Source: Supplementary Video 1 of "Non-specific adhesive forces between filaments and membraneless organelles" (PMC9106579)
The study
The authors ask how membraneless organelles (stress granules, bodies of protein and mRNA found in cells under stress) and cytoskeletal filaments (microtubules) are arranged relative to each other in U2OS cells, a human osteosarcoma line. Most of their measurements are on fixed cells; this movie is of a live cell.

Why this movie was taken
It is the live example of a cell treated with sodium arsenite (0.5 mM in the imaging medium), a stress used to trigger stress granules. The cells stably express GFP-tagged G3BP1, a stress granule marker protein (shown in magenta), and microtubules are labelled with the live dye SiR-tubulin (shown in green). Cells were plated on fibronectin-patterned coverslips. Single merged panel, epifluorescence, 100x oil objective, 37 °C. Field of view 26.3 × 16.4 µm. The time stamp is mm:ss, from 00:00 to 50:30; 102 frames, so about 30 s apart if evenly spaced. The paper does not say exactly when arsenite was added relative to 00:00.

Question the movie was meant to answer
How do the G3BP1 signal and the microtubules behave over time in an arsenite-treated cell, and how do they relate to each other in different parts of the cell?

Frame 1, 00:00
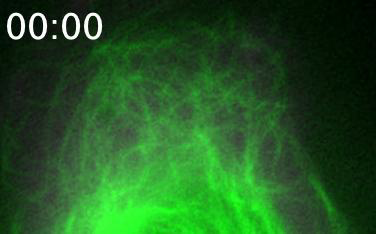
This part of a U2OS cell contains a microtubule network running through cytoplasm that holds diffuse G3BP1, with no stress granules yet visible. G3BP1-GFP forms a smooth crescent, strongest next to a rounded G3BP1-poor region that is probably the nucleus and fading toward the thin periphery, as expected for a soluble cytoplasmic protein. SiR-tubulin is densest over and around that region. From there microtubules fan outward, thinning into a crossing mesh in the flatter periphery, where some curve along the cell margin. Because this is epifluorescence, the thicker cell body adds out-of-focus signal, so its brightness overstates microtubule density. The haze seems clearest in the gaps between bundles mainly because less tubulin signal overlies it there; G3BP1 itself shows no matching pockets.

In unstressed cells, most mRNA is occupied by ribosomes and G3BP1 stays dispersed. From other work, arsenite causes oxidative stress that activates the kinase HRI, which phosphorylates eIF2α and stalls initiation. Ribosomes then run off, and the exposed mRNA binds G3BP1, driving condensation into granules that grow and fuse. Microtubules could carry these granules by motors, or act as a mesh that confines them and limits their coalescence.

The cell therefore appears to be at a pre-granule stage, although arsenite may already be acting. The test is where G3BP1 condenses, and whether granules occupy the gaps, follow filaments or displace them.

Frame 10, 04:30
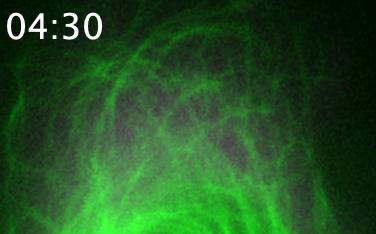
The cell is still in its pre-granule stage: G3BP1 remains diffuse, with no lasting compact focus, while the microtubule network rearranges considerably. Within the first minute or so, microtubules near the distal margin gather into a curved arc that persists. A bent bundle beside it, conspicuous until about 02:00, then loses its shape. By 04:00, filaments nearer the cell body have parted around an elongated gap, roughly 2 by 3 µm, which is still open at 04:30.

G3BP1 haze shows clearly in this gap, probably because less tubulin signal overlies it rather than because protein has accumulated there. Such gaps therefore form before any visible granule, so condensates are not needed to push filaments apart.

Whole bundles shift and bend within minutes, which suggests motor forces or actin flow, with growth and shrinkage of individual microtubules probably contributing. Arsenite cannot be singled out as the cause without an untreated comparison. The absence of granules fits the delay needed for translation to stall and ribosomes to run off.

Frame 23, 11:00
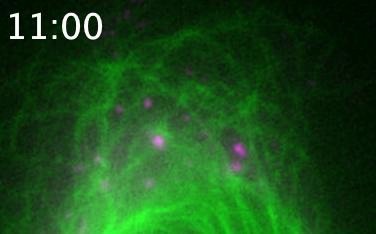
The cell has crossed the threshold for stress granule assembly. G3BP1 is still diffuse at 07:30, shows around a dozen faint foci by 08:00, and by 11:00 has formed more than fifteen granules, the brightest nearly 1 µm across. Near-synchronous appearance at scattered sites fits nucleation throughout the G3BP1-rich cytoplasm around the nucleus once ribosome run-off exposes enough mRNA. The surrounding haze falls only by about a tenth meanwhile, so much G3BP1 probably remains soluble.

Coarsening begins almost at once. Two faint foci at 09:00 give way by 09:30 to the bright central granule lying between them, possibly an early coalescence. The elongated gap left open by microtubules gains a granule by 08:30. Another granule then moves about 1.5 µm from the flank between 10:00 and 10:30 to become its neighbour, so this pair was partly assembled by movement. No fusion between them is visible by 11:00.

That gap shows that a pre-existing opening can host granules, but it is not a general rule here: taken together, the first foci appear over filament-rich and filament-poor places about equally. Overlap in epifluorescence does not prove contact. Meanwhile the distal arc loosens and its gap partly fills with filaments, so any niches are themselves changing.

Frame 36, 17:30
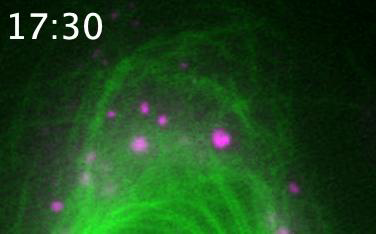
The cell has moved from nucleating granules to coarsening them, and G3BP1 now shows liquid-like fusion. The two granules sharing the elongated gap are bridged by 11:30, form a dumbbell by 13:00 and round up by about 15:30 into a body a little over 1 µm across. Relaxation over about four minutes suggests surface tension working against a viscous interior. The central granule also changes from elongated at 13:00 to round, possibly another fusion, though overlap or defocus could mimic it.

Meeting does not always mean fusing. Two granules beside the cell body close from about 2.6 µm, look joined at 15:30, yet are about 1.9 µm apart again at 17:30, so they probably only passed at different depths. Total granule G3BP1 signal roughly doubles over this interval, so recruitment, presumably with mRNA, continues too.

Meanwhile, microtubules of the distal mesh consolidate into long arcs and side bundles, leaving a filament-poor zone distal to the granules. It extends well beyond them, so displacement by granules is an unlikely explanation; bundle sliding is more plausible. On the opposite side, the edge of the G3BP1-poor nuclear region advances about 1.5 µm toward the granules, mostly after 14:00. Nuclear movement or a focus change could explain this; either way, the granules now lie closer to the nuclear rim.

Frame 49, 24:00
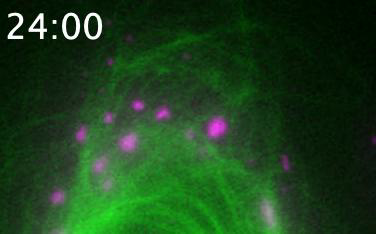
The stress granules are now maturing mostly in place: they persist, and several brighten, but no fusion is clear among the well-resolved distal ones. Two neighbouring small granules come within about 1.2 µm of each other at 19:30–20:30, then part to about 1.9 µm by 21:00, so sharing a clearing is not enough to make them coalesce. They jostle by about a micrometre or less, with no long directed runs of the kind sustained motor transport would give. Nearer the nucleus, a faint granule closes on a brighter neighbour at 23:00 and is no longer separate at 24:00, a probable small fusion.

The largest granule stretches at 18:30–19:30, changes its long axis by 21:00 and is compact again by 24:00 without dividing. That suggests a soft body deformed by its surroundings, though an unresolved small fusion could do the same.

At the flank of the cell body, G3BP1 forms a streak about 2 µm long, distinct from 20:30 and parallel to the bordering microtubules. Bundles may squeeze it there, or the granule may adhere and spread along them; granules overlapping in depth could also produce that shape.

Tubulin signal fades across the whole field, no faster in the distal arcs than near the nucleus, which points to dye bleaching rather than selective loss of distal microtubules.

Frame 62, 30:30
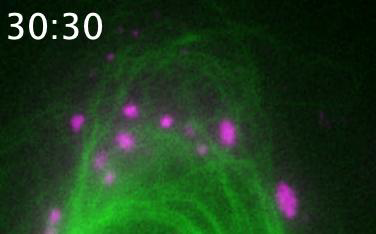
Coalescence has resumed on both flanks of the cell body and in the distal row. On one flank, a small granule reaches the side of the former streak by 26:00 and is no longer separate at 27:00. A second drifts about 1.5 µm toward the cell body, touches at 28:30 and is absorbed by 29:30. The product, roughly 2.5 by 1.2 µm, remains elongated along the bordering microtubules at 30:30. The bundle may constrain it, though relaxation may simply be unfinished. This granule also shifts outward, from overlapping the bundle to lying beside it, so its brightening may largely reflect better focus.

On the opposite flank, a granule drifts toward the cell body and by 27:30 forms one continuous rod, over 2 µm long, with another granule there, a probable end-to-end fusion. Slow cytoskeletal flow could carry such granules, although microtubule-based transport remains possible.

In the distal clearing, a small granule lies about 2.5 µm from its neighbour at 27:00, the two approach within a minute and a half, form a two-lobed body at 28:30 and are compact by 29:30. The small granule therefore probably fuses rather than dissolves. The largest granule again changes its long axis without splitting, supporting a soft body in a moving mesh. As these mergers proceed, resolvable granules fall from about 18 to 13.

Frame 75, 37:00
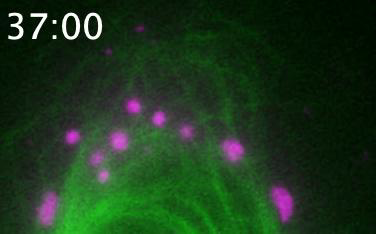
Granules continue to coalesce, now within the distal clearing. Two faint granules about 1.7 µm apart close in by 31:30, appear as one elongated body at 32:30 and are more compact by 34:00. This is probably another liquid-like fusion, and it shows that neighbours in the filament-poor zone can still merge. Yet most others, including the nearby row of three beside the cell body, stay separate, so proximity alone does not decide the outcome.

The two flank granules remain elongated along the edge of the dense microtubule array. One, already rod-like, slides more than 1 µm distally and so comes fully into view by 36:30, nearly 2.5 µm long. The other is still not round about 7 minutes after its last merger, which favours sustained confinement, or adhesion along the bundle, over slow relaxation.

Two outer granules, including the largest distal one, drift roughly 1 µm toward the cell body at the same time. Because the rod-like flank granule moves the opposite way, one shared inward flow does not explain these motions; local sliding of the network is more plausible. The largest granule becomes lobed at 35:30–36:30 without dividing. The brightening and dimming of several granules together probably reflects focus rather than G3BP1 exchange. Tubulin keeps fading at a similar rate everywhere, so bleaching explains it better than loss of distal filaments.

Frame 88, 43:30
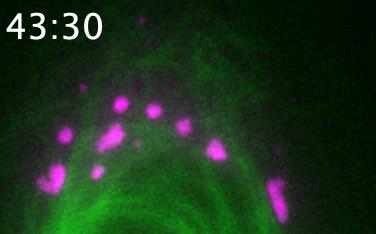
The cell is still coalescing its stress granules, and two members of the row beside the cell body now fuse. They touch around 39:00, share a neck at 40:00 and lose it by 41:30, while the third granule of the row remains apart. The product, about 2.3 by 1.2 µm at 43:30, is still elongated over 4 minutes after contact, whereas the first fusing pair rounded up in about that time. Confinement by the overlapping microtubule mesh or a more viscous, ageing interior could explain this; from other work, arsenite granules in U2OS cells are viscoelastic and often not spherical at rest [PMC10191439].

The flank granules are deformed differently. One stretches along the edge of the dense array to about 3 µm; the other shifts about 2 µm distally, shortens and bends into a hook by 43:30. Surface tension alone would not produce these shapes, so moving bundles or flow probably pull or squeeze them, although an added small granule could contribute to the hook.

A tiny peripheral granule travels nearly 3 µm toward the cell body, mostly after 41:30, at roughly 1 µm per minute. Actin-driven flow would fit that slow pace, but so would interrupted microtubule transport, and the neighbouring flank granule moves the opposite way, so a uniform inward flow is unlikely.

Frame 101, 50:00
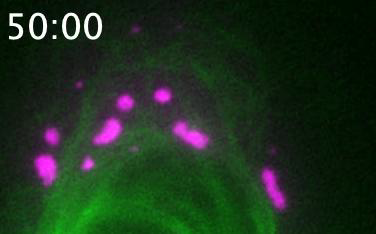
The stress granules still behave as soft, fusing bodies, about 40 minutes after the first foci. Two G3BP1 granules beside the cell body close from about 2.8 µm apart, touch by 48:00 and remain a lobed body some 3 µm long at 50:00. They approach more than their neighbours do, so local network movement or slow flow probably brings them together.

The hooked flank granule folds in between 44:30 and 47:00 and becomes compact, which suggests that surface tension can still reshape a granule once pulling or squeezing eases. By contrast, the earlier row product remains elongated about 11 minutes after contact, and the opposite flank granule stays rod-like along the dense array's edge. That uneven relaxation favours local confinement over uniform ageing, though granules may differ in viscosity.

One distal granule shifts about 1 µm away from the cell body in the last minute, so purely inward flow is too simple. A microtubule bundle persists between the compact flank granule and the inner row, a plausible barrier to their mixing.

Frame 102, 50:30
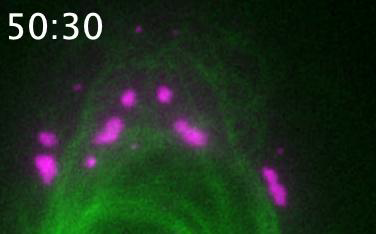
The system changes little in this last half minute: the stress granules persist, none merges or divides, and displacements stay at about 0.3–0.4 µm. Granules shift in different directions, one distal granule away from the cell body and a small flank granule toward the margin, which fits local jostling in a moving mesh better than one shared flow. That flank granule also flattens beside its compact neighbour without clearly joining it. The newest fusion product remains elongated and lobed about 2.5 minutes after contact, so its relaxation is incomplete. Slight dimming of several granules, as faint distal microtubule arcs sharpen, probably reflects focus.

Overall, G3BP1 condensed throughout the cytoplasm around the nucleus, in at least one space that microtubules had already left but also over filament-rich places, then coarsened by recruitment and fusion. Large granules now ring the nuclear region, mainly along or just outside the edge of the dense microtubule array. That is consistent with the network influencing where they grow, mix and round up, whether by confining them, by carrying them together or by adhering to their surfaces. Separating these would require perturbing microtubules.

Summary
Arsenite probably stalls translation through eIF2α phosphorylation, exposing mRNA that condenses with G3BP1 into stress granules. Here, G3BP1 stays diffuse until about 07:30, forming a smooth crescent around a G3BP1-poor region that is probably the nucleus, while microtubules rearrange and open gaps. Faint foci appear by 08:00, and more than fifteen granules are present by 11:00. The granules then coarsen. A pair sharing one gap is bridged by 11:30 and round by about 15:30, as expected for liquid-like bodies. Fusions or probable fusions follow on both flanks and in the distal row around 26:00–29:30, then at 32:30–34:00, 39:00–41:30 and 48:00. Resolvable granules fall from about twenty to eleven, while their total G3BP1 signal rises more than fivefold from 11:00 to 50:00, so recruitment contributes too, with some help from focus and granules sliding into view. By 50:30, fewer, larger granules ring the nuclear region along or just outside the dense microtubule array, some still elongated. Granules mostly jostle or drift slowly, in differing directions, which fits a moving mesh better than sustained motor transport. Tubulin signal fades by roughly half or more everywhere, no faster distally than near the nucleus, so bleaching is the likeliest cause.

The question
Partly answered. G3BP1 changes from diffuse (00:00) to scattered granules (11:00) and then larger ones (30:30–50:30), while microtubules remain densest around the nucleus and sparse distally throughout. The gap that opened by 04:00 and held a granule by 08:30 shows that clearing can precede condensation, but the first foci as a group show no preference for filament-poor places. Later, tubulin signal is typically 5–10% lower at granules than just around them, so exclusion is weak and local, and their surroundings are not the sparsest part of the cell. Granules in the distal clearing are often compact, whereas flank granules elongate along the dense array's edge (30:30, 43:30, 50:30), through confinement, bundle movement or adhesion to microtubules. In other cells, depolymerizing microtubules reduces granule movement and fusion [PMC3132543], so the network may help granules meet as well as confine them. Epifluorescence cannot resolve contact in depth, and one cell without an untreated or microtubule-perturbed comparison cannot establish cause.

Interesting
1. Relaxation after fusion is uneven: the first pair rounds within about 4 minutes of contact, whereas the row product stays elongated about 11 minutes after contact. Confinement, ageing, larger size or the viscoelastic, non-spherical character reported for arsenite granules in U2OS cells [PMC10191439] could explain this. I am confident of the difference, not the cause. FRAP at matched ages and sizes, plus acute microtubule depolymerisation after fusion, would separate these.

2. Granules change shape without dividing: the largest distal one changes its long axis (18:30–30:30), and a flank granule hooks (43:30) then compacts by 47:00. This suggests soft bodies under local forces; moderately sure, since small fusions or overlap could mimic it. Three-dimensional imaging with actin labelled, under myosin or microtubule inhibition, would test it.

3. Granules converge from opposite sides: a tiny peripheral granule moves inward nearly 3 µm at roughly 1 µm per minute, while a flank granule slides distally by more than 3 µm between 30:30 and 43:30 and the nuclear edge advances about 1.5 µm by 17:30. Local network motion, interrupted motor transport or nuclear movement might bring granules together. This is tentative, since focus changes could shift the nuclear edge; tracking granules with nuclear and actin labels, with and without dynein inhibition, would test it.

